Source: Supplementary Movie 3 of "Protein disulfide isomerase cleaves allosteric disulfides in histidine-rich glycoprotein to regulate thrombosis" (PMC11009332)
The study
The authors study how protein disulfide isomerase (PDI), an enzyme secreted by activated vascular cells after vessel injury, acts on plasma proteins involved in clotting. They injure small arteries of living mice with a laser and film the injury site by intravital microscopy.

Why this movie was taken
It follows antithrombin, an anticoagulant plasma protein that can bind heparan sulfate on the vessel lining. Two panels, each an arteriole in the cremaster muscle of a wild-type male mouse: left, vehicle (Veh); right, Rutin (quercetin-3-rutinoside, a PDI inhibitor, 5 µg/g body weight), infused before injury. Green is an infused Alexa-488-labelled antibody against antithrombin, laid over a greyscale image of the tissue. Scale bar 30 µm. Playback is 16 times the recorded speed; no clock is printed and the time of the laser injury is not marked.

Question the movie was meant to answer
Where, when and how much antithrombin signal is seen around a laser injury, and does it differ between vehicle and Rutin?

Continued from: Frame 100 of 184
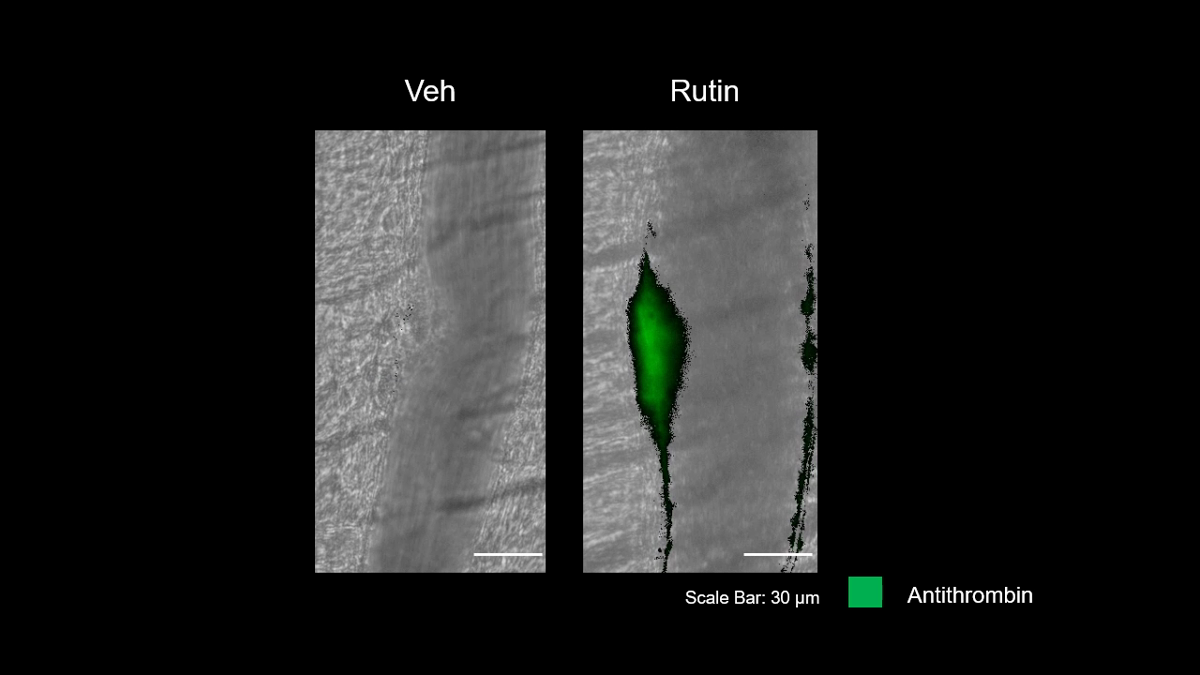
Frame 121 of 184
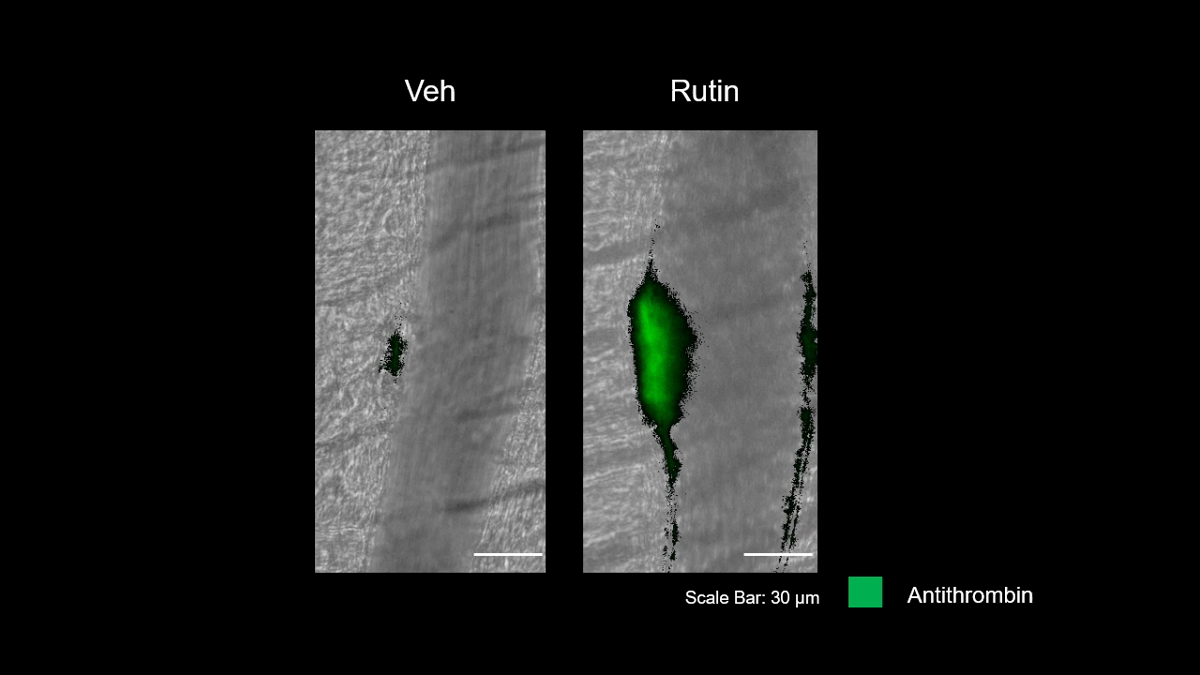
The vehicle wound appears to be losing its thrombus while a little antithrombin stays in the wall. The pale mound fades and the blood column regains a nearly straight edge beside the injury. Loosely held platelets were probably shed, although no fragment is seen leaving and a focus change could hide some of the mound. Antithrombin reappears in the very next frame as a patch about 20 by 10 µm, then flickers and ends slightly smaller. A return that quick means the blank was lost detection, so a small pool persists on the tissue side of the wall.

The Rutin deposit keeps its width, near 28 to 29 µm, but after an early low its total signal climbs by roughly a fifth, and its core brightens and spreads along the wound as its ends become blunter. The opposite wall shows no matching rise, so this is not a general gain in detection. Antithrombin is therefore probably still concentrating within the injured wall, while the thin line continuing along the same wall breaks into specks. The much larger Rutin pool still fits PDI limiting retention, but unequal injuries remain possible.

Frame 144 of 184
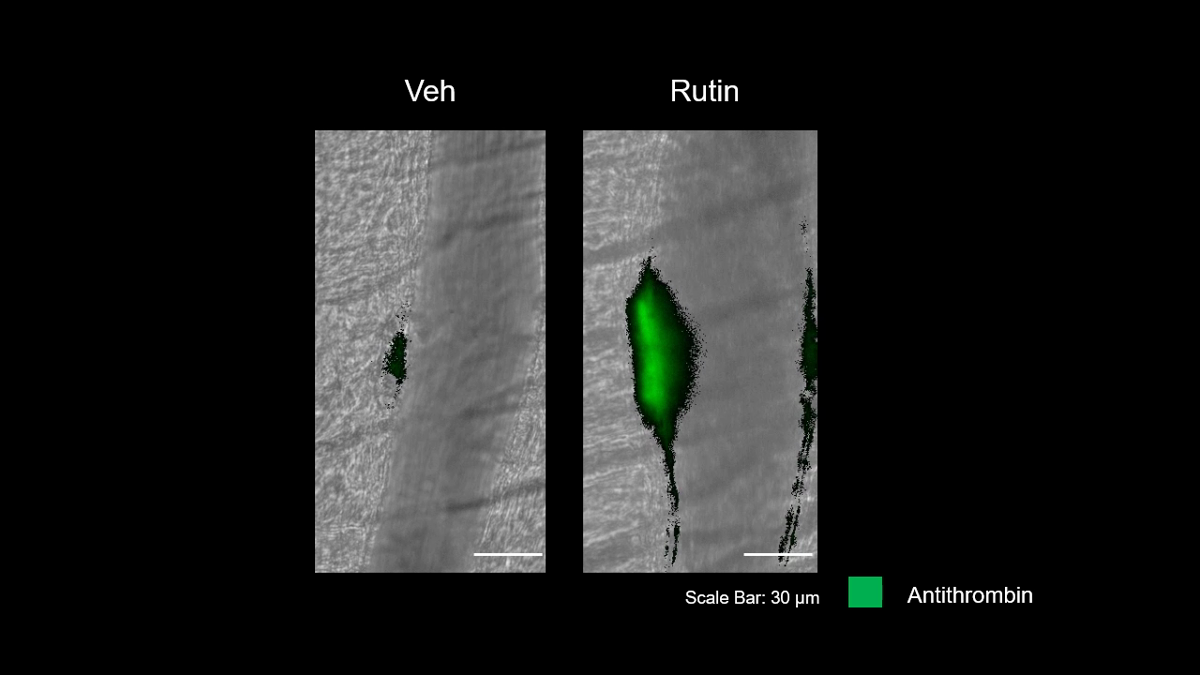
The Rutin wound is still taking up antithrombin slowly, although its outline has settled. The deposit stays near 29 to 32 µm wide, differences no larger than its flicker, but its total signal rises by close to a tenth and its brightest zone enlarges slightly. That zone remains on the tissue side, with only a dim fringe facing the blood. Most antithrombin therefore seems held in or against the injured wall, where heparan sulfate beneath lost endothelium or complexes with thrombin could retain it. Filling of sites within a fixed wound area would give this pattern of brightening without spreading. The opposite wall stays patchy and gains little, so brighter detection overall is unlikely.

The vehicle wall keeps its faint patch, about 20 to 25 by 10 µm, with little change. Its mound has not clearly re-formed, but the blood column begins to bend in again by a few micrometres beside the patch near the end, perhaps the start of new platelet recruitment.

The contrast fits PDI limiting retention, with the same caveats of unequal injury and starting signal.

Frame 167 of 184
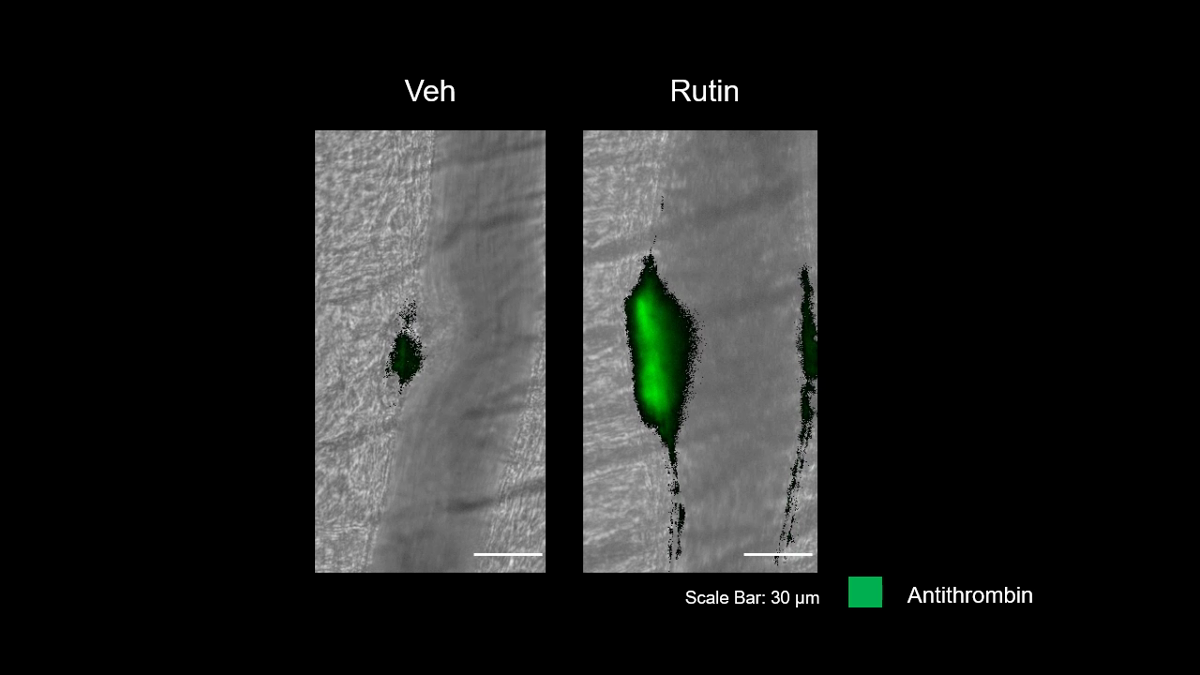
The vehicle wound is building a thrombus again, so it still recruits clot material after apparently losing its first mound. A pale mound returns early in the interval, bends the blood column about 20 µm inward, and keeps growing. It is probably mostly unlabelled platelets, supported by continuing thrombin generation. A focus change could reveal hidden clot, but the muscle bands barely shift and the bulge advances steadily rather than appearing at once.

Antithrombin follows: after the mound appears, its patch widens from about 10 to 15 µm, toward the blood, with specks along the wall. It reaches the mound's base, perhaps bound to fresh thrombin or trapped in the clot, while most of the mound stays unmarked.

The Rutin deposit holds at about 31 µm, but it brightens by roughly another tenth, and its tissue-side core strengthens while the opposite wall stays patchy. It is therefore still concentrating antithrombin in the injured wall rather than spreading. That slow gain beside renewed clotting in the vehicle vessel fits PDI opposing antithrombin retention, with the same caveats.

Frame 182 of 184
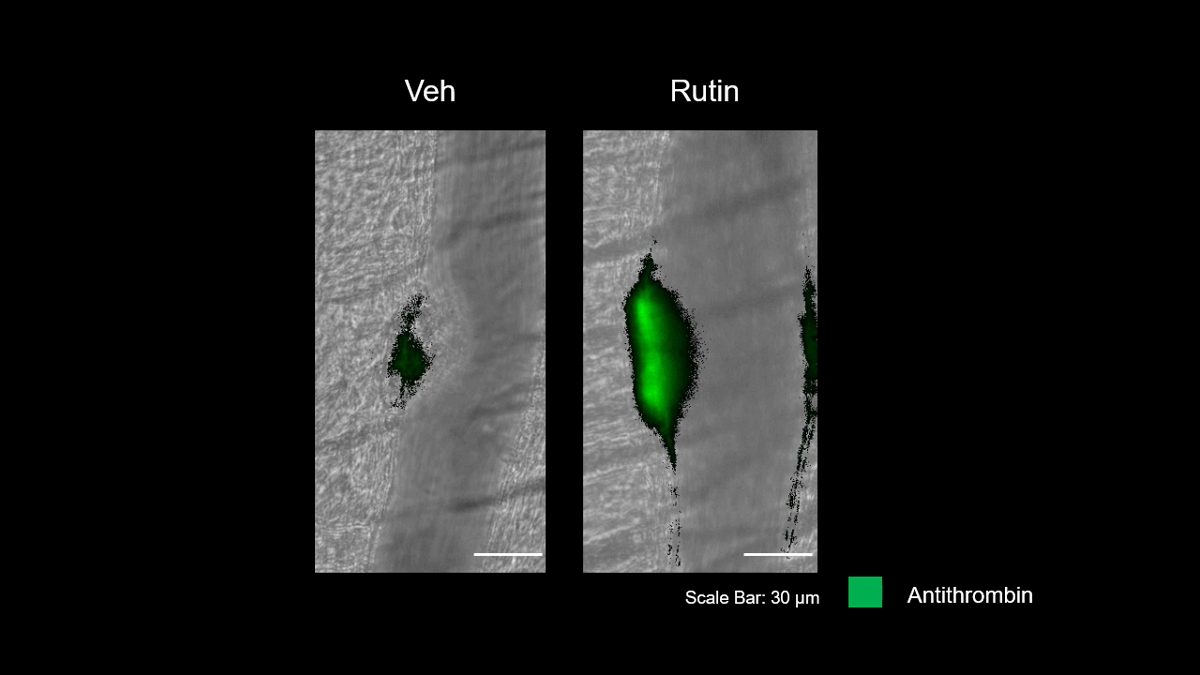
The vehicle thrombus is still present and growing only slowly, so platelet arrival is probably now just ahead of loss to flow. Its pale, grainy mound becomes rounder and its edge advances by only about 1 to 3 µm once a slight shift of the tissue is allowed for, reaching roughly 25 µm from the original wall line. The platelets are unlabelled, so the mound's makeup remains inferred. Antithrombin increases more clearly: its patch at the mound's base enlarges by about a third, widening to about 19 µm, and its specks extend along the wall. Most of the mound remains unmarked, so this antithrombin seems tied to the damaged wall and the clot's base.

The Rutin deposit is now close to a plateau, about 31 to 33 µm wide with the same tissue-side core and almost no further brightening. The thin line continuing along the same wall is reduced to specks, and a weaker pool remains on the opposite wall. This larger, longer-lasting pool fits PDI limiting antithrombin retention, probably on heparan sulfate, but one vessel per treatment, unequal starting signal and possibly unequal injuries leave that unproven.

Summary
Antithrombin circulates in plasma and restrains thrombin and factor Xa, especially when bound to heparan sulfate. PDI released after injury may alter that binding. No clock is printed, so times are frame numbers. From frame 1, the Rutin vessel carried faint antithrombin along both walls, fading slowly, while the vehicle wall was bare. Injury is unmarked but probably fell at frames 47–48, when the vehicle wall turned ragged; local signal followed at 51. The vehicle arteriole then narrowed by about 20% by frame 60, probably through smooth muscle contraction. The Rutin deposit widened from about 13 µm at 51 to 25 µm by 66 and 30 µm by 86. Its width then stayed near 28–33 µm, but after a small dip around 104 its signal climbed by nearly half, concentrated on the tissue side, and levelled off only near the end. The vehicle patch grew until about 89, halved within four frames, then grew again after 159. A pale mound, probably unlabelled platelets, began to form there around 60–66, faded by 121, returned from about 146 and reached roughly 25 µm into the lumen by 182. Label could hide any mound in the Rutin vessel.

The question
The movie answers this partly. It shows where and how much: antithrombin gathers at the injured wall in both vessels, and the Rutin deposit covers about six times the vehicle area at frames 86 and 182, and is brighter and steadier. Vehicle signal stays a small patch at the wall and the mound's base. When is fairly clear too: both begin near frame 51, and the Rutin deposit expands mostly before 86 but brightens long afterwards. The direction fits PDI limiting antithrombin retention. It cannot establish that cause, because there is one vessel per treatment, injuries may be unequal, and wall signal already differed before injury.

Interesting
1. Antithrombin lined both Rutin walls before any visible injury. Rutin may affect resting endothelium, or antibody dose and detection may differ. The pattern is clear; its cause is uncertain. In the companion movie, labelled histidine-rich glycoprotein (HRG) gave no comparable wall lines before injury in a Rutin vessel. Film the same vessels before and after Rutin, with a control antibody and heparinase.

2. The antithrombin pattern mirrors HRG, whose deposit in that companion movie is large with vehicle and small with Rutin. HRG can neutralize heparan sulfate (PMC6148461), so PDI might help HRG displace antithrombin. This is a hypothesis from different mice. Label both proteins in one vessel, with and without HRG.

3. The vehicle mound came and went, with antithrombin only at its base. The clot may shed and regrow where its interior admits little antithrombin, or focus may have hidden some of it. I am fairly confident of the regrowth, which was steady. Label platelets, fibrin and antithrombin together and take z-stacks.

4. The two vessels changed calibre differently. The vehicle narrowing was gradual with sharp tissue, so constriction is likely, and part of the vessel had reopened by 86. The Rutin walls jumped about 15 µm apart in one frame, then eased back along one stretch by about 121; the jump suggests refocusing or a recording break, the slow return could be real. Measure diameter and flow with fixed focus.

